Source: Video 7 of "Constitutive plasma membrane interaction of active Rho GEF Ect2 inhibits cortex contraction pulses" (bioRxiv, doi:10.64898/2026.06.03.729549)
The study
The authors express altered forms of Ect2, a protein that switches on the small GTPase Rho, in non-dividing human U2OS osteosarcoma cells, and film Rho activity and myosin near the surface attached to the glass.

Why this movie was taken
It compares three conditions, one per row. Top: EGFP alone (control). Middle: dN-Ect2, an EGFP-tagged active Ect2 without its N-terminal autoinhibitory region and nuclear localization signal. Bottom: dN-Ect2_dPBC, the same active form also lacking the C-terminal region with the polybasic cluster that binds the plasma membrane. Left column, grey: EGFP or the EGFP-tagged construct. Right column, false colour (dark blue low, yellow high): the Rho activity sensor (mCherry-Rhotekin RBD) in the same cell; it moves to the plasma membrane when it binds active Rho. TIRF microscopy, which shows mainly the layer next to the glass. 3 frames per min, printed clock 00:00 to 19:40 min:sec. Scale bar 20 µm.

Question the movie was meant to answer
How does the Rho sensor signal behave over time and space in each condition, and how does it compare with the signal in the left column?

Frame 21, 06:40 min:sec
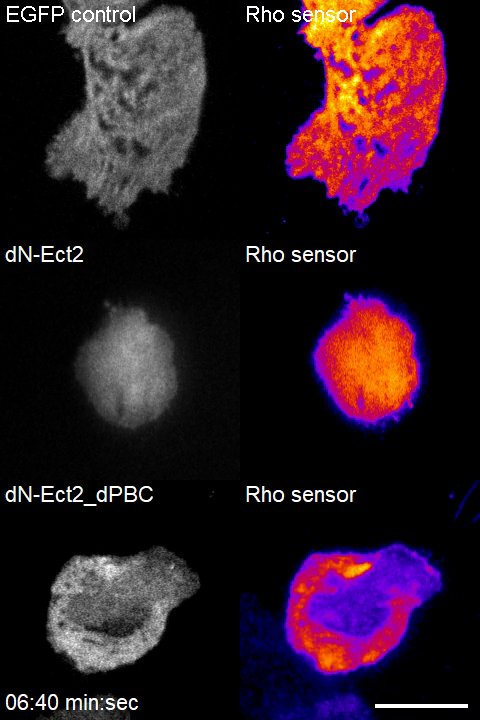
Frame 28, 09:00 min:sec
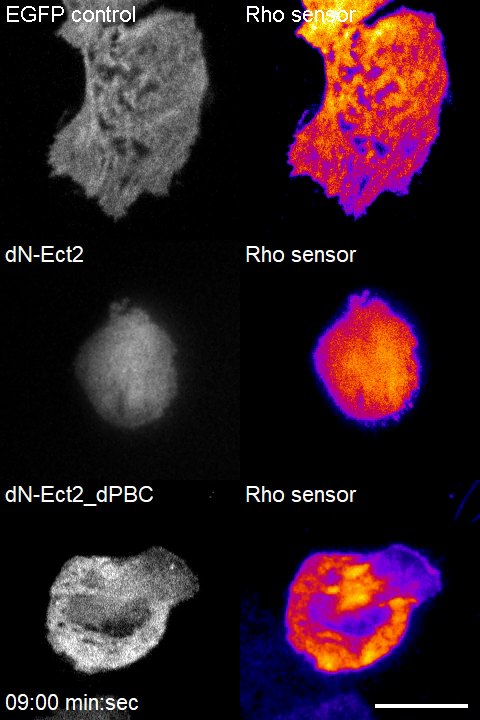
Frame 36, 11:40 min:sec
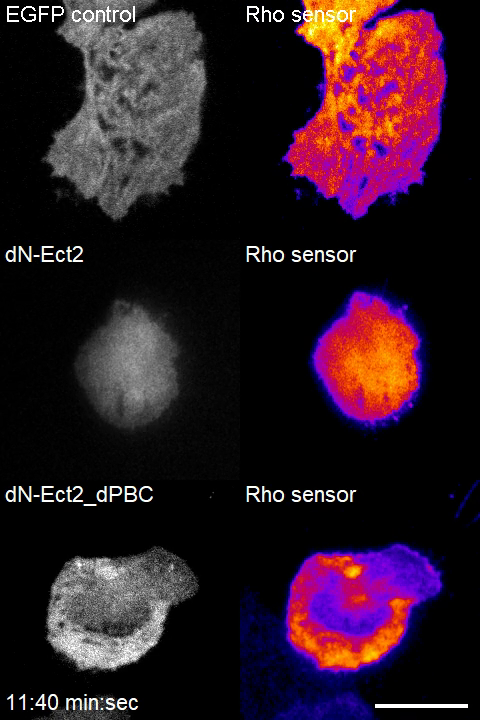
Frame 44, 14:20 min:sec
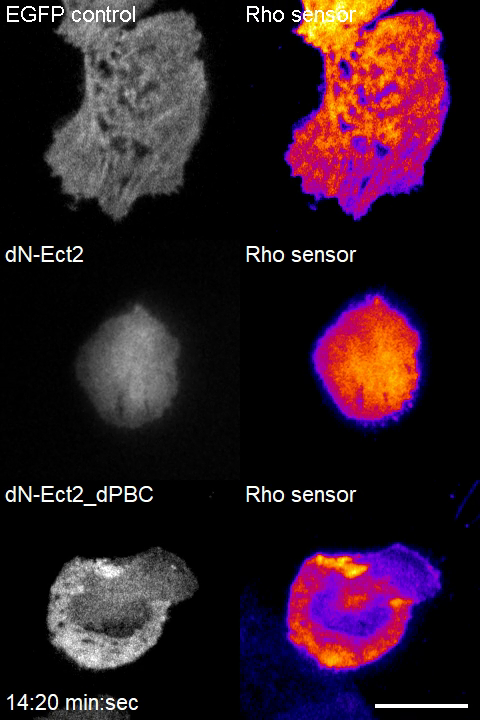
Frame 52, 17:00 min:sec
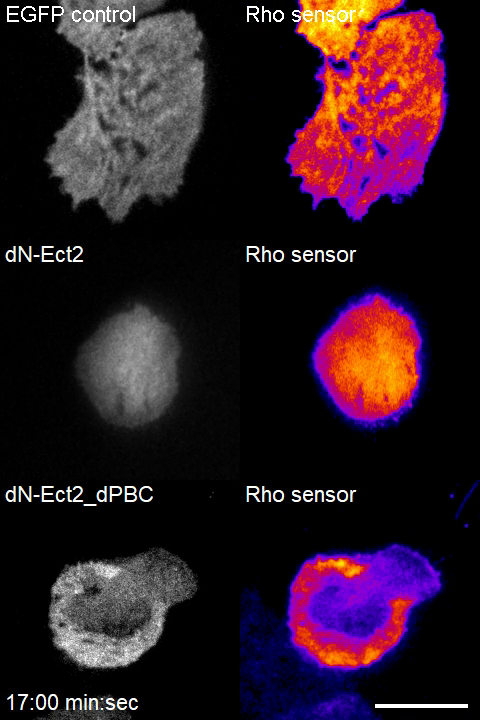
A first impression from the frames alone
Construct shifts from a fairly even spread to a rim band as the central oscillator weakens, as if centre and rim compete for Ect2. Seen: the construct is fairly even at first with a dark central crescent. From about 06:00 it builds up along the margin while the low central zone widens to an oval. Sensor then becomes persistent at the rim from about 09:00, and central pulses are weaker from about 13:00, with a long gap of about 120 s near the end. Inference: the rim may capture a limited pool of Ect2 or Rho and starve the centre, moving the cortex from an oscillating to a persistent state. A rising central membrane or thicker cell body could produce part of this.

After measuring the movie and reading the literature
Edge and centre brighten together, not in competition
In the one filmed cell making a Rho activator without its membrane anchor, the activator becomes relatively richer at the edge and the central Rho pulses later weaken, but from one quiet moment to the next edge and centre changed in the same direction every time (11 of 11), which speaks against the edge starving the centre; the cause is untested.

The tests that would settle this, a membrane marker, a view of the cytosolic pool and more pulsing cells, are not in the files. Everything here is one cell, twelve pulses and one rim surge.

The cell expresses active Ect2 without its membrane anchor. Rho in its centre pulses every 60-120 s with construct and sensor in step (r 0.92). The first reader saw construct move to the rim as the central oscillator weakened, and suggested that the rim starves the centre.

The relative rim enrichment is real: between central pulses, rim/centre construct steps from about 1.24 to about 1.4 during 6-10 min and then levels off. The EGFP and dN-Ect2 rows show no such step, and a neighbour in the field is steady. The even start is exaggerated, because frames 1-2 are a central pulse. Rim Rho stays clearly raised in only 4 of 9 lower and left sectors, plus an upper-left patch.

Central pulses weaken in place (peak SD 51 to 27), but the largest measured pulse, 102 units, falls at 09:00, inside the rim surge, when starvation should be at work.

Competition predicts opposite changes. From trough to trough, rim and centre construct changed in the same direction in 11 of 11 steps, whatever regions were used. The central box rises from 106 to 130 and ends at 103. The visible total is not fixed: it rises 18% and then falls 25%. The apparent opposition between rim/centre ratio and pulse amplitude is weak and changes sign once time is removed.

Against my reading: outside the surge the rim-centre level correlation is absent (n = 7), because the centre ends slightly lower for the same rim. A weak slow shift remains, and an optical change common to both regions could hide mild competition. I put competition at about 10%.

The cause of the shared rise and decline is untested. The footprint shrinks 13%, so adhesion or TIRF geometry probably contributes. The sensor's half-rise follows the construct in 8 or 9 of 9 sectors, but the delay depends on the baseline chosen and whole-trace correlation shows no lag; it is weak evidence only.

Fig 4H plots this cell's central rise and declining pulses without comment; no figure plots the rim. GEF level is known to set pulse amplitude for GEF-H1 (PMC7710677), and a model notes that Ect2 focusing need not deplete the remaining cortex (PMC4905281). What is left as new is small: one rim trace from one cell.

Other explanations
1. Rim captures limited Ect2 or Rho and starves the centre (first reader). For: ratio and amplitude trend oppositely (rho -0.41, p 0.18 box; -0.54, p 0.07 oval); centre ends lower relative to rim. Against: with time removed the sign turns positive (+0.61, +0.77; n = 12); pre-pulse ratio does not predict the next pulse (rho -0.20, -0.15); rim construct does not predict amplitude (+0.20 box, +0.41 oval; neither significant); 11 of 11 steps co-directional; largest pulse inside the surge. About 10%; an unseen cytosolic pool keeps it alive.
2. Adhesion or TIRF geometry (retraction, tighter rim contact, lifting centre). For: footprint shrinks 13%, lobe also dims 105 to 84, both channels fall at the end. Against as sole cause: sensor half-rise follows construct in 8 or 9 of 9 sectors; but the delay depends on the baseline chosen (mostly 40-80 s with an early one, mostly 15-35 s with a late one) and whole-trace cross-correlation peaks at lag 0 (checks versus 30, 35), so this is weak. May contribute, about 50%; not exclusive.
3. Bleaching. For: dN-Ect2 row dims 13-17%. Against: this cell rises first and the neighbour does not dim. At most part of the late decline.
4. GEF-level-dependent network state, as for tuned GEF-H1. Compatible, untested, about 20%.

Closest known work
Nearest opened: PMC7710677 (Kamps 2020). Same: U2OS, TIRF, Rho pulses whose amplitude depends on GEF level (low, high, then damped). Differs: GEF-H1, imposed tuning, no rim/centre split. 
PMC4905281 (Goryachev 2016; opened). Same: model in which rising local Ect2 gives a steady Rho zone beside waves, and focusing overexpressed Ect2 need not deplete the rest. Differs: embryo furrow, model. 
PMC9206115 (Michaud 2022; opened): Ect2 and RGA-3/4 oocyte waves; no rim capture in the passages read. 
Not opened, search entries only: PMC5177604, PMC7464287 (limiting-GEF Cdc42 model). 
Left as new: only the rim trace of this cell, a non-travelling rim surge rising with the centre.

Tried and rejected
Rim level, rim/centre ratio, pre-pulse ratio and time as predictors of pulse amplitude: no negative dependence once time is removed. Lobe level predicts amplitude (0.69, 0.90) but the lobe itself pulses, so not used. Co-variation outside the surge: absent in levels (n = 7), present in step signs (11 of 11 overall). Sensor-after-construct onset delay: direction mostly holds, size depends on baseline, so my earlier 'about 1 min' is withdrawn. 'Rim sensor returns to its start' narrowed to 5 of 9 sectors. Travelling rim wave: not seen on the lower and left rim. Oscillator moving away: no, maximum stays near the same place in 3 of 4 windows while peak SD falls 51, 41, 31, 27. Movie 5 dN-Ect2 rim against centre: r +0.41 but a different construct in a colour overlay, not a test.

